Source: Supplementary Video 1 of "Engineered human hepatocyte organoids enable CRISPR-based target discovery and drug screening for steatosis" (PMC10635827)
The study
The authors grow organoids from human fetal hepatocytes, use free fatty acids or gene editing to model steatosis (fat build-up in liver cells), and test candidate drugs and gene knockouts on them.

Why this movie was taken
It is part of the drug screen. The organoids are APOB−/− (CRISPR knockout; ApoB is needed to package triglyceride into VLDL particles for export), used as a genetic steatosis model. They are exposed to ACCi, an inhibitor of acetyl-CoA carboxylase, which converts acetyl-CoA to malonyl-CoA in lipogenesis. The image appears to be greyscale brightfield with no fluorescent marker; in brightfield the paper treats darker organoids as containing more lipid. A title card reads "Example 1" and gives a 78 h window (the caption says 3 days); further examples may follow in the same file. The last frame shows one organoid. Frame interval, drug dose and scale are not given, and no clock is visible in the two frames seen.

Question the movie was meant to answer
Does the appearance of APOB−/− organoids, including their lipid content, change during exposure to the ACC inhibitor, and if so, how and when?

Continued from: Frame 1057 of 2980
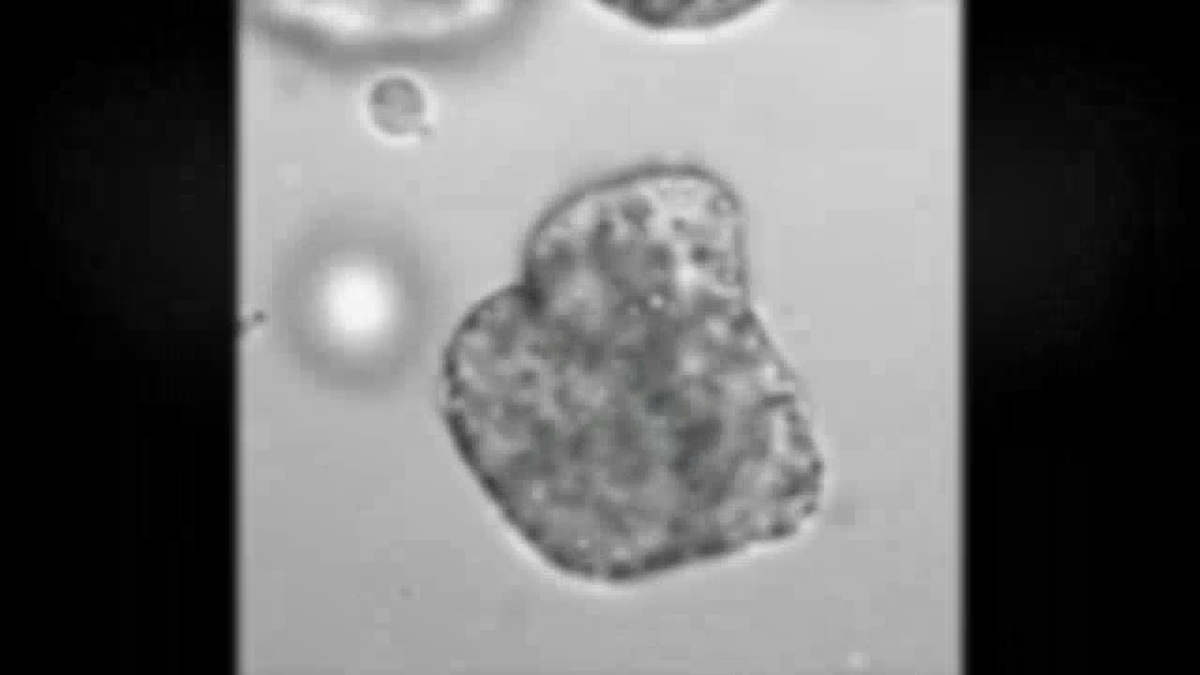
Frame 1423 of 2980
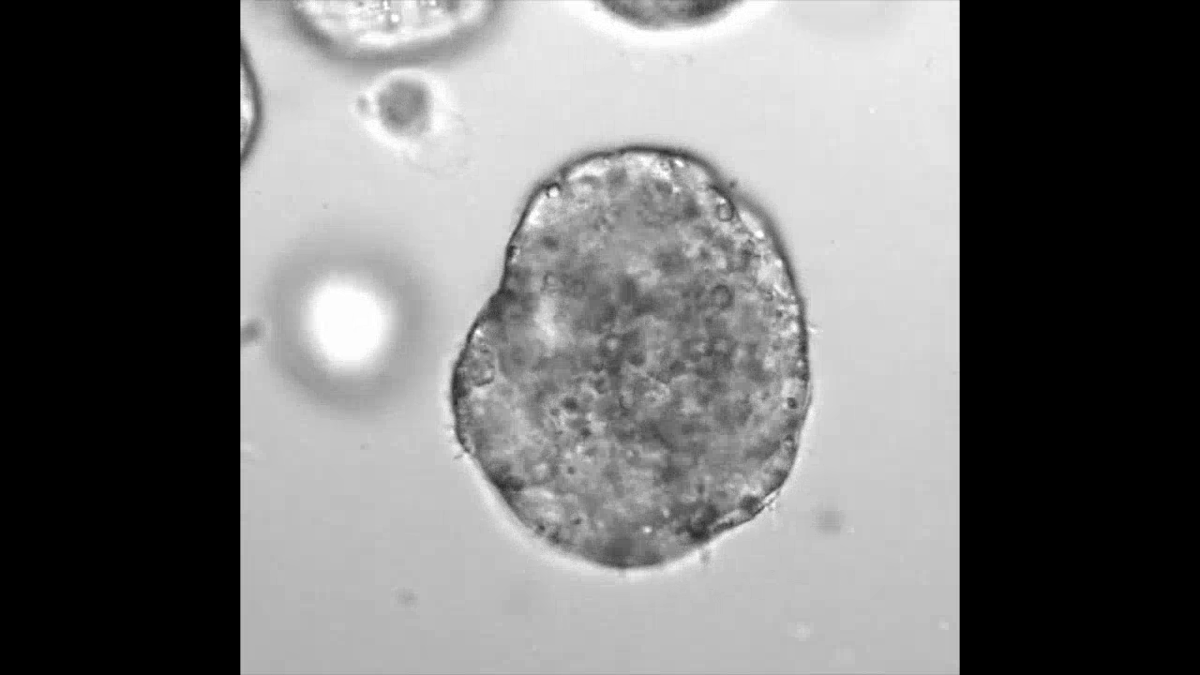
The second organoid's hepatocytes round up into a more compact mass, while any fat loss is less clear than in the first. The upper lobe broadens, its notch on one flank disappears and the other becomes a shallow dent, leaving a near-oval outline of almost unchanged projected area. Cell rearrangement driven by cohesion and cortical tension probably explains this better than growth.

Once the dissolve is over, the cells can be seen to hold many discrete round droplets, many of them ringed or bright-centred. By the end these are only slightly sparser in the lower body and rim, a small change that softer focus could produce as easily as triglyceride depletion. The centre pales over roughly the first day, then darkens back to about its starting level as the mass rounds. Rounding probably thickens the tissue, which would darken the core and the former pale lobe without new fat and could mask a modest loss.

Thin strands appear along the rim from about the middle of the interval. One becomes a stalk tipped with a small knob, lasts several hours and shrinks away; it may be a retraction fibre, a protrusion or trapped debris. The organoid stays intact, with no sign of widespread cell death.

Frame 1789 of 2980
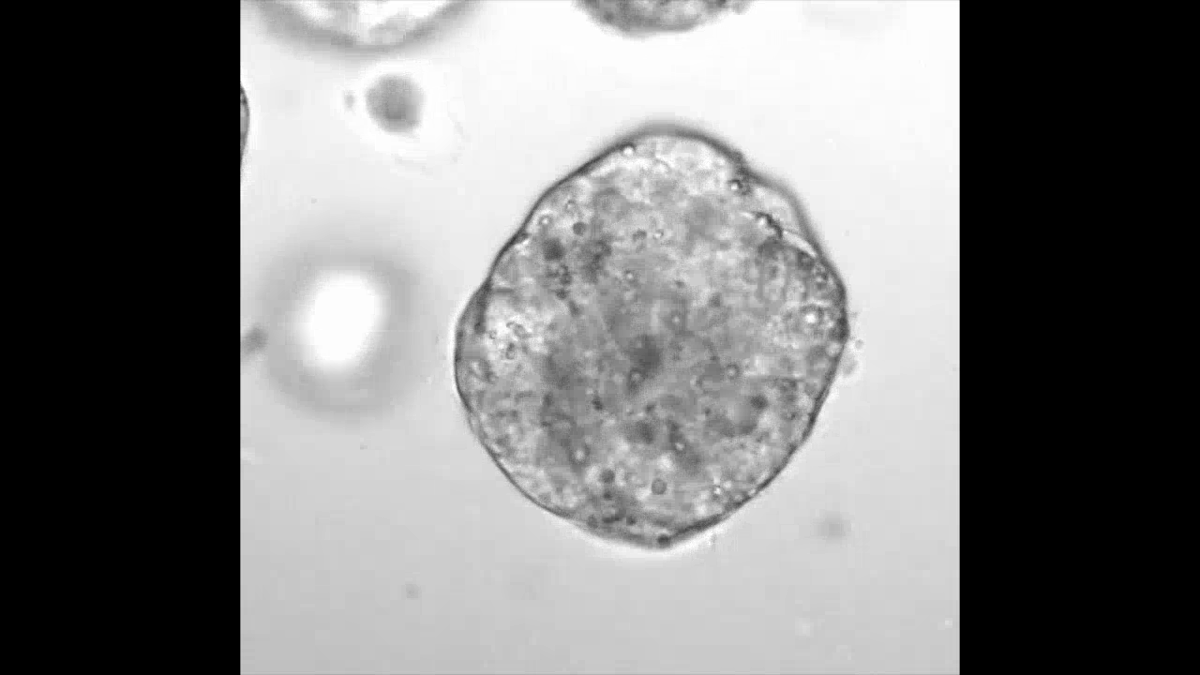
The second organoid's hepatocytes first look denser and then clearer, so some net fat depletion is probable by the end, though reshaping accounts for part of it. Relative to the background, the core keeps darkening until about 38 h, if playback is even, with the tissue now compact and probably thicker. It then lightens steadily, breaking into patches separated by clearer tissue, and by the end both core and rim are roughly a tenth lighter than when the example began. That net gain suits lipolysis and oxidation outpacing triglyceride synthesis under ACC inhibition, whereas the first part of the lightening merely undoes the earlier darkening.

The hazy darkness changes more than the droplets do: discrete ringed droplets become only slightly scarcer and persist in the interior and rim to the end. Droplets too small to resolve may be consumed faster, because they offer lipases more surface per volume, though fusion into larger droplets could also leave this pattern.

A notch deepens on one flank and then nearly disappears, the outline broadens slightly, and a new crease forms at the upper right rim. Cells are probably still rearranging, and slight flattening could add to the paling. Small bodies at one flank come away from the rim, perhaps debris or shed cell fragments, but the tissue stays cohesive, so widespread death is an unlikely cause of clearing.

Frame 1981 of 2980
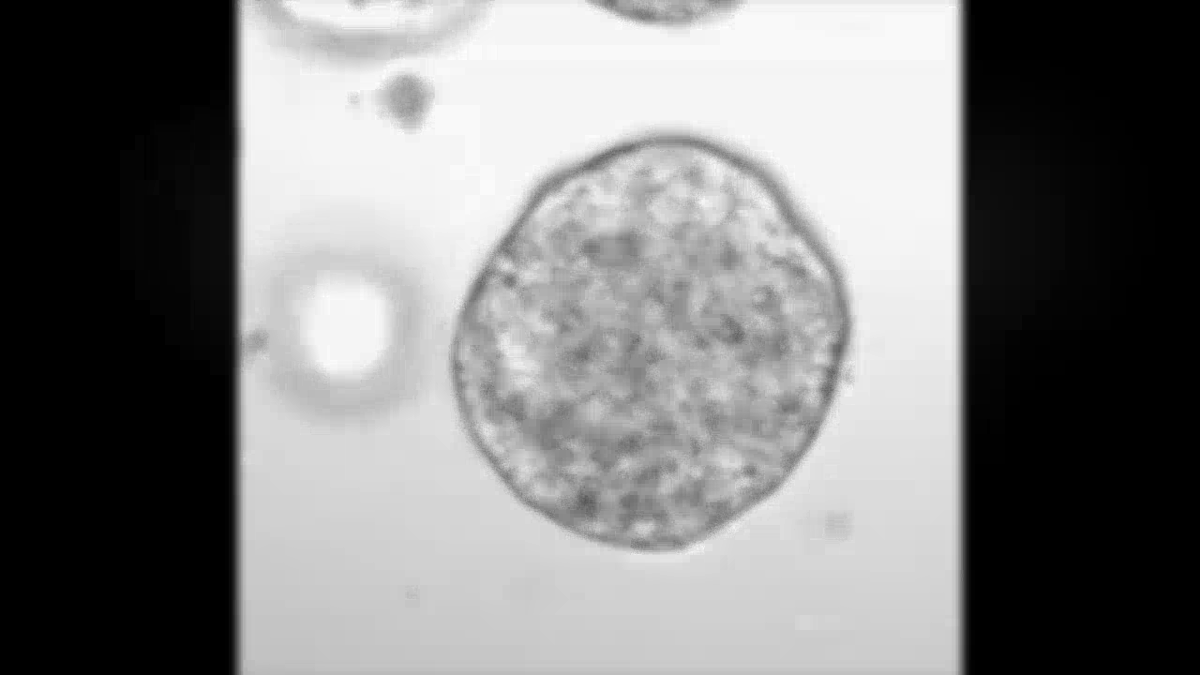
The second organoid's hepatocytes lose a little more of their dense, patchy darkness but keep a residual droplet pool, so net fat depletion is modest here. The dark central patch evens out into mid-grey, while discrete ringed droplets persist in the interior and near the lower rim until the last sharp view. ACC inhibition blocks fat synthesis, not esterification of fatty acids already present or taken up from medium, which might sustain this pool without ApoB export. Lipolysis may also simply be incomplete.

Beneath the top and upper-right rim, a pale, droplet-poor zone becomes more distinct as the crease there smooths. These cells may be lipid-poor or thinly spread, so this need not be local clearance. The outline also rounds, consistent with continued cell rearrangement, and the tissue remains cohesive.

The final softening and apparent droplet loss are probably the start of another dissolve, not lipid clearance. Both examples thus show partial thinning, less complete here.

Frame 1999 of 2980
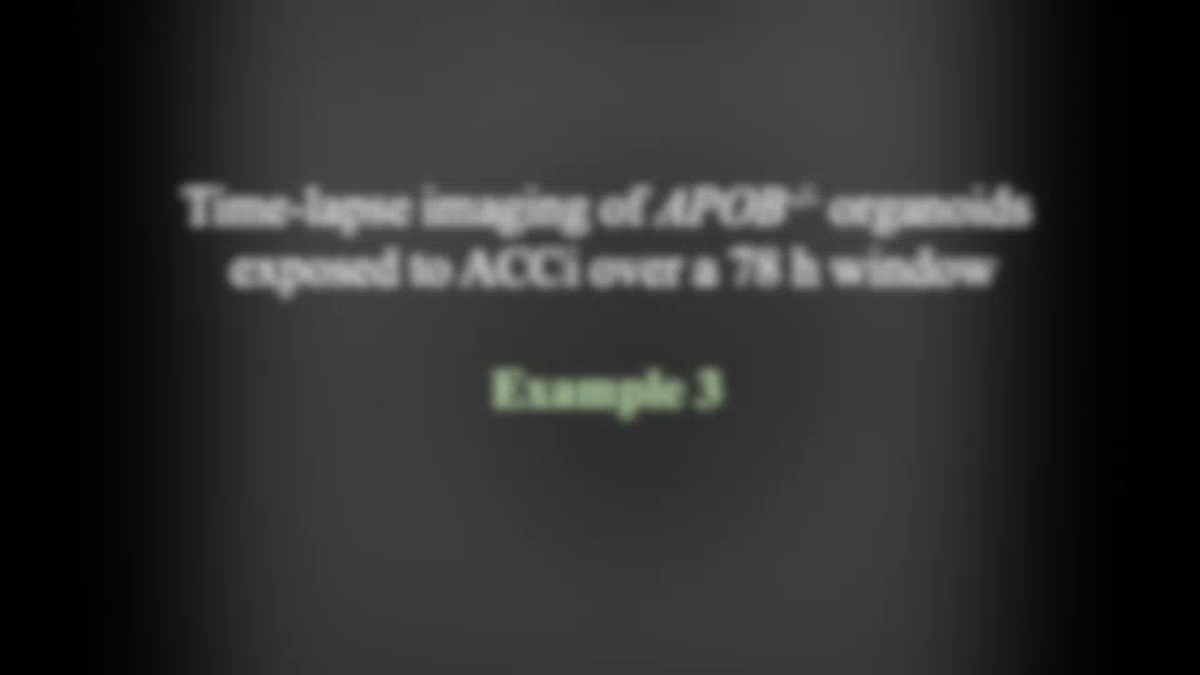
The second organoid's hepatocytes show no new response: Example 2 dissolves into the Example 3 title card, so the fading of droplets and rim is the transition, as I suspected. The last clear view shows intact, rounded tissue still mottled with inclusions, so its cells probably retained a sizeable triglyceride pool at the end of the window.

If playback is even across 78 h, this organoid's clearest thinning ran from roughly 38 to 60 h, after its core had first darkened as the mass rounded up, whereas the first organoid's was already evident within about a day and a half. Rounding into thicker tissue could have hidden earlier fat loss; a larger starting store or slower lipolysis could also delay visible clearing even if acetyl-CoA carboxylase was inhibited equally early. The difference in timing is therefore not yet a difference in lipid metabolism.

The card gives the same genotype, inhibitor and window, so Example 3 can test whether partial thinning recurs and how its timing varies. It still provides no untreated control.

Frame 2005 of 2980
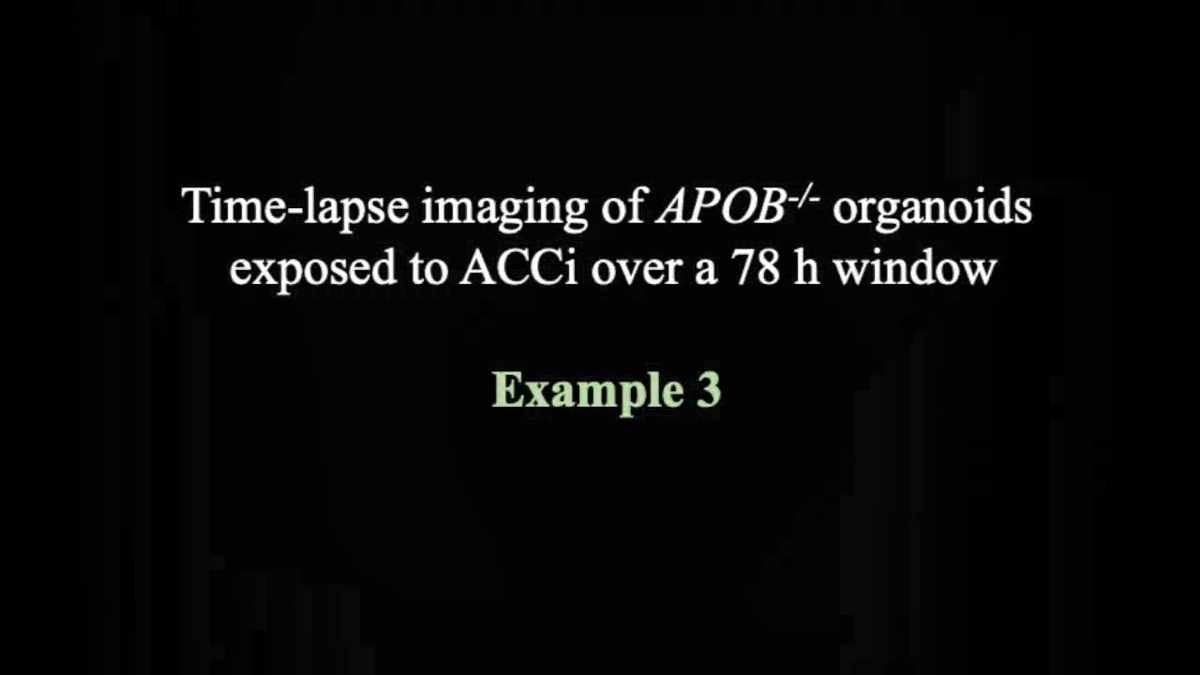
No hepatocytes are visible in this interval: the second organoid has faded completely and only the Example 3 title card remains, so nothing new is learned about lipid stores, drug response or tissue health.

The third organoid's cells can help separate two explanations for the slower, less complete thinning in the second. If thickness or starting fat load sets the pace, a thin or lightly loaded organoid should clear early and a dense one late, with its rim ahead of its core. If pace does not follow load or thickness, differences in lipolysis, mitochondrial oxidation or fatty acid uptake become likelier, though one more organoid can only hint at this. Three chosen examples also cannot show how typical the response is across the culture.

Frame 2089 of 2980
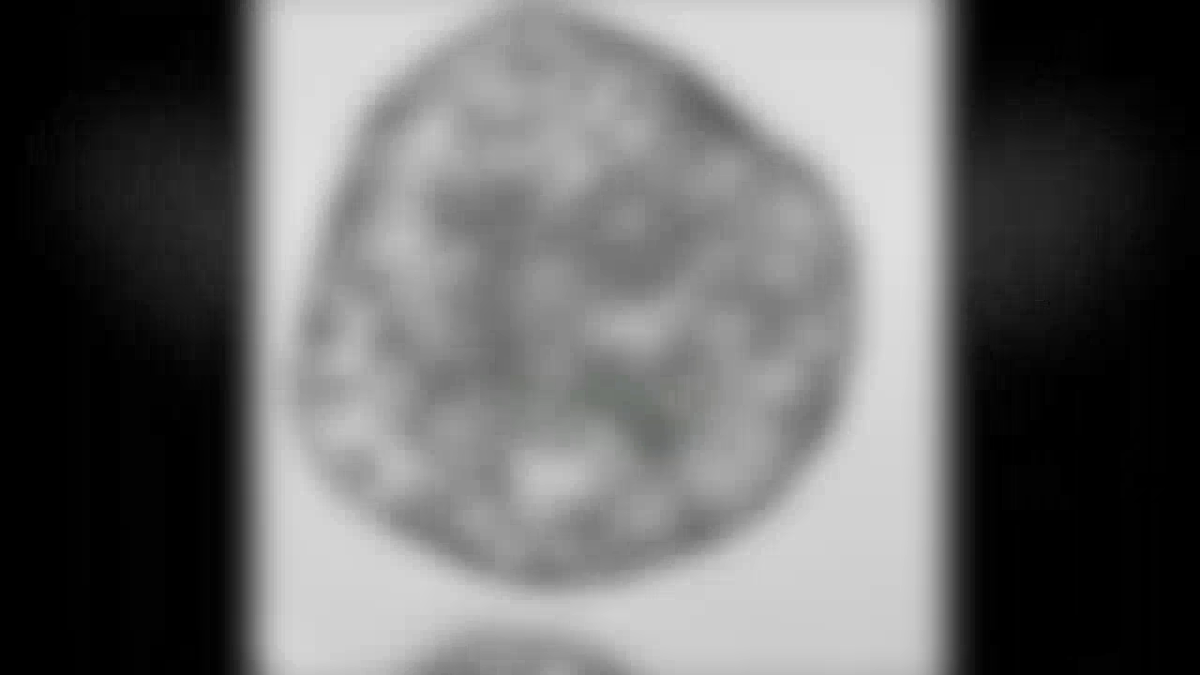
The third organoid's hepatocytes come into view as a single compact, rounded mass, but their fat stores cannot be measured yet because the dissolve still blurs individual droplets. The near-round, slightly angular outline lacks the lobes of the first two organoids, which suggests a cohesive, tension-smoothed tissue. One blurred view cannot show whether that shape is settled, so later paling will still need to be weighed against spreading or rounding.

Darker patches in the centre and along parts of the rim alternate with paler areas, including a bright spot low in the interior. Dense patches could be clusters of lipid-filled cells or thicker tissue; the bright spot could be a large droplet, vacuole, small lumen or thinner tissue. Part of another organoid lies just below, apparently separate, and may serve as a comparison. The visual baseline must await the first sharp frame, so no ACCi response can be read here.

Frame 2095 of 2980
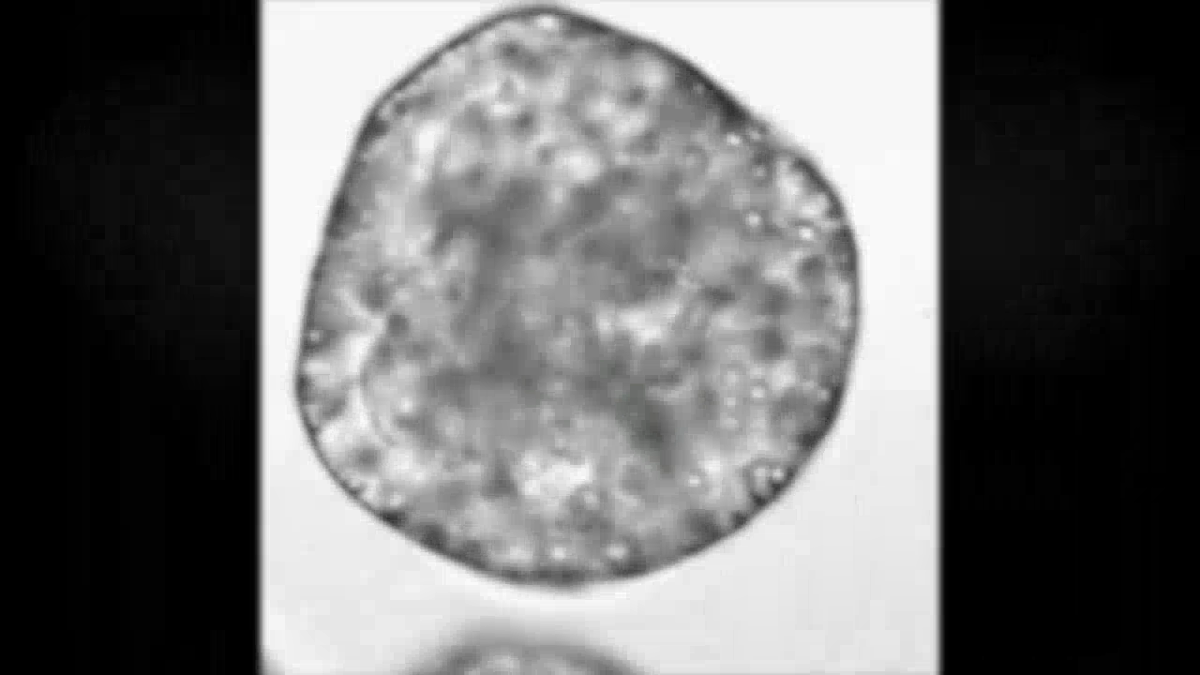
The third organoid's hepatocytes begin with a visible lipid store, probably triglyceride held back by the loss of ApoB export. Small, round, bright-centred inclusions dot the right flank and lower rim, where overlying tissue is thinner and single droplets are easiest to follow. Blurred dark spots between them may be droplets at other depths, though nuclei or dense cytoplasm could look similar, and the last of the dissolve still softens them. The centre is hazier and greyer, so its fat load cannot be separated from its thickness.

The bright spot I noted low in the interior resolves into an irregular, mottled pale patch, which makes a single large droplet or vacuole unlikely. A curved line inside the lower left flank may mark a fold, the edge of a cell cluster or the wall of a small cavity.

The cells form a cohesive mass with a taut, continuous edge, still separate from the organoid below. The sharpening is the dissolve ending, so this is close to the visual baseline, not an ACCi response.

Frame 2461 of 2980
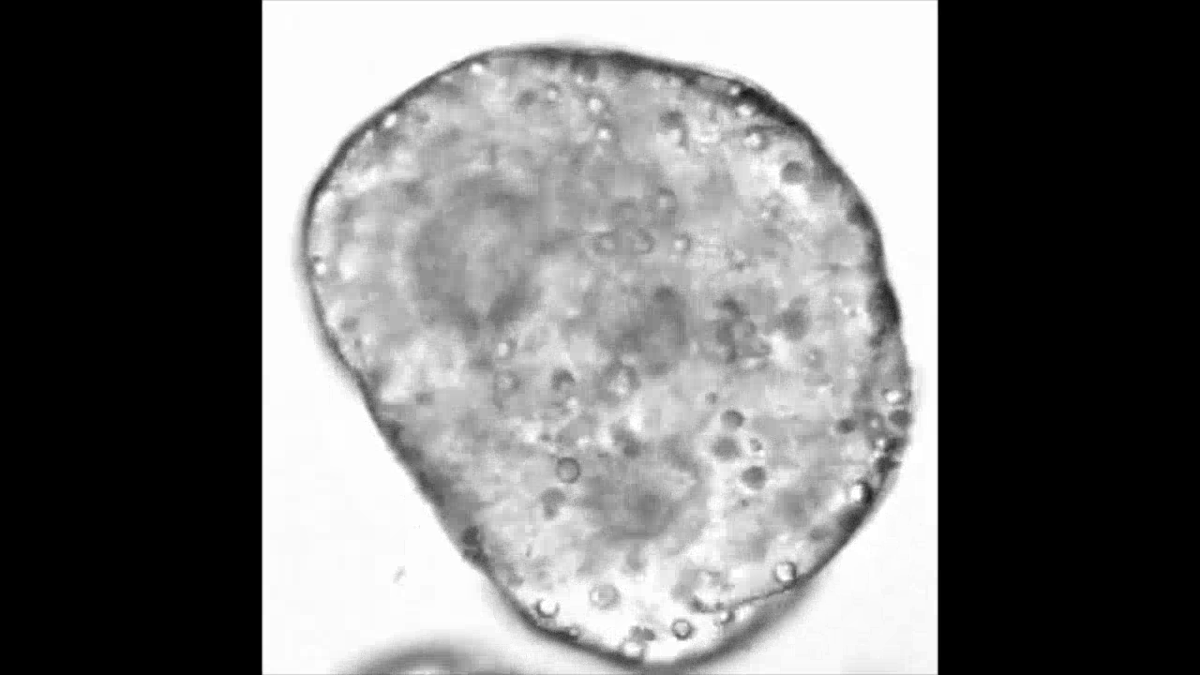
The third organoid's hepatocytes probably lose part of their dense lipid load, but a pool of discrete droplets remains. The dark, hazy interior gradually pales and breaks up, including near the rim, by more than the background brightens, while round ringed droplets stand out more clearly and stay about as numerous after the first few hours. Small droplets may be oxidised first, or fuse into larger ones, which would change the look without removing fat. The organoid's outline also spreads by roughly an eighth, so thinner tissue may account for part of the paling. Droplets crowd the pale lower pole midway and are sparser there by the end, but movement could explain that as well as consumption.

Two large rounded compartments with distinct borders appear, each up to about a third as wide as the organoid: one at the upper left within the first few hours, the other low in the interior near the middle of the interval. Both then look smaller and lose definition. They are far too big to be ordinary droplets and may be lumens or cell clusters, either shrinking or passing through focus.

One flank flattens and the lower pole extends. The tissue stays intact, so cell rearrangement is likelier than breakdown.

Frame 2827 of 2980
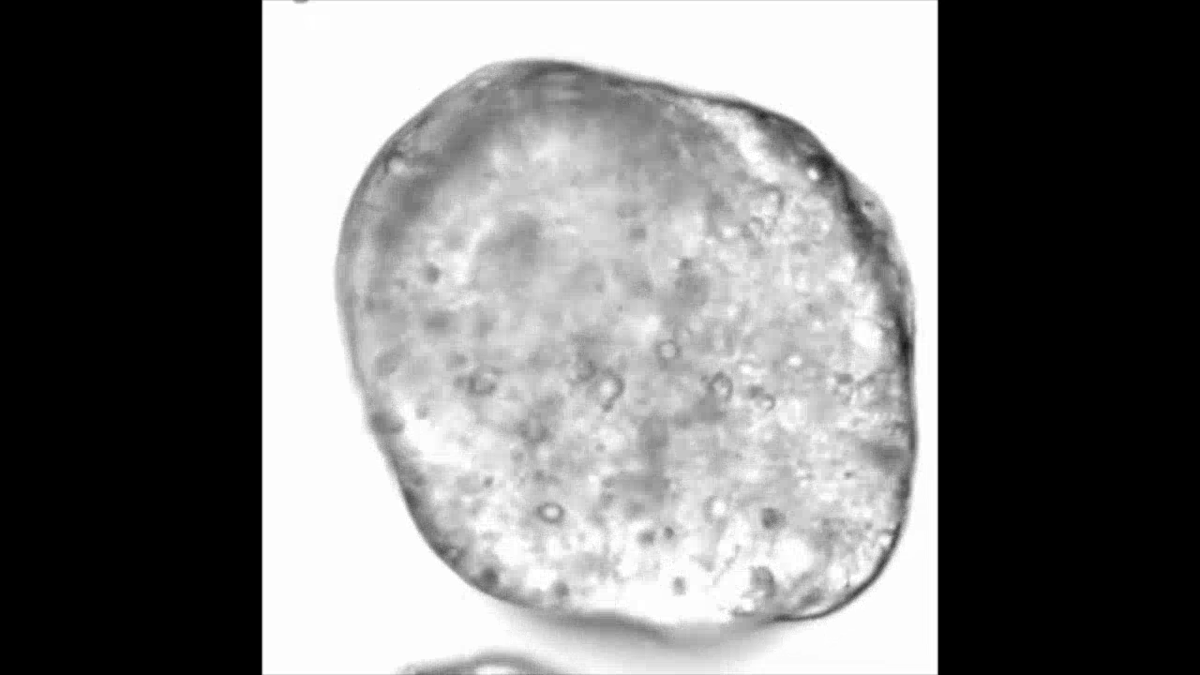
The third organoid's hepatocytes may continue a slow, partial fat depletion, from roughly 33 to 65 h if playback is even. Hazy dark patches in the interior lighten, and the crisp droplets that studded the rim become sparse, which would fit lipolysis and oxidation outpacing triglyceride synthesis under ACC inhibition. The support is weaker than before, because the surrounding medium reaches full white early in the interval, so paling can no longer be judged against it, and detail softens, which hides droplets. The decline is also uneven: droplets gather along the lower right rim, then across the lower interior, before thinning to a scattered ringed set. Droplet-bearing cells are therefore probably moving or passing through focus, so not every disappearance is consumption.

The lower pole's extension reverses as it draws in, the flattened flank bows outward and the opposite lower corner fills, leaving a rounder, similarly sized mass. Cortical tension and cell rearrangement explain this better than growth. A smooth grey band around paler tissue forms at the upper left, perhaps a fold or a wall of cells. A bulge carrying several droplets rises on the right rim, lasts roughly 7 to 9 h and smooths away, so lipid-bearing cells at the surface are being pushed out and taken back into the contour while the tissue stays intact.

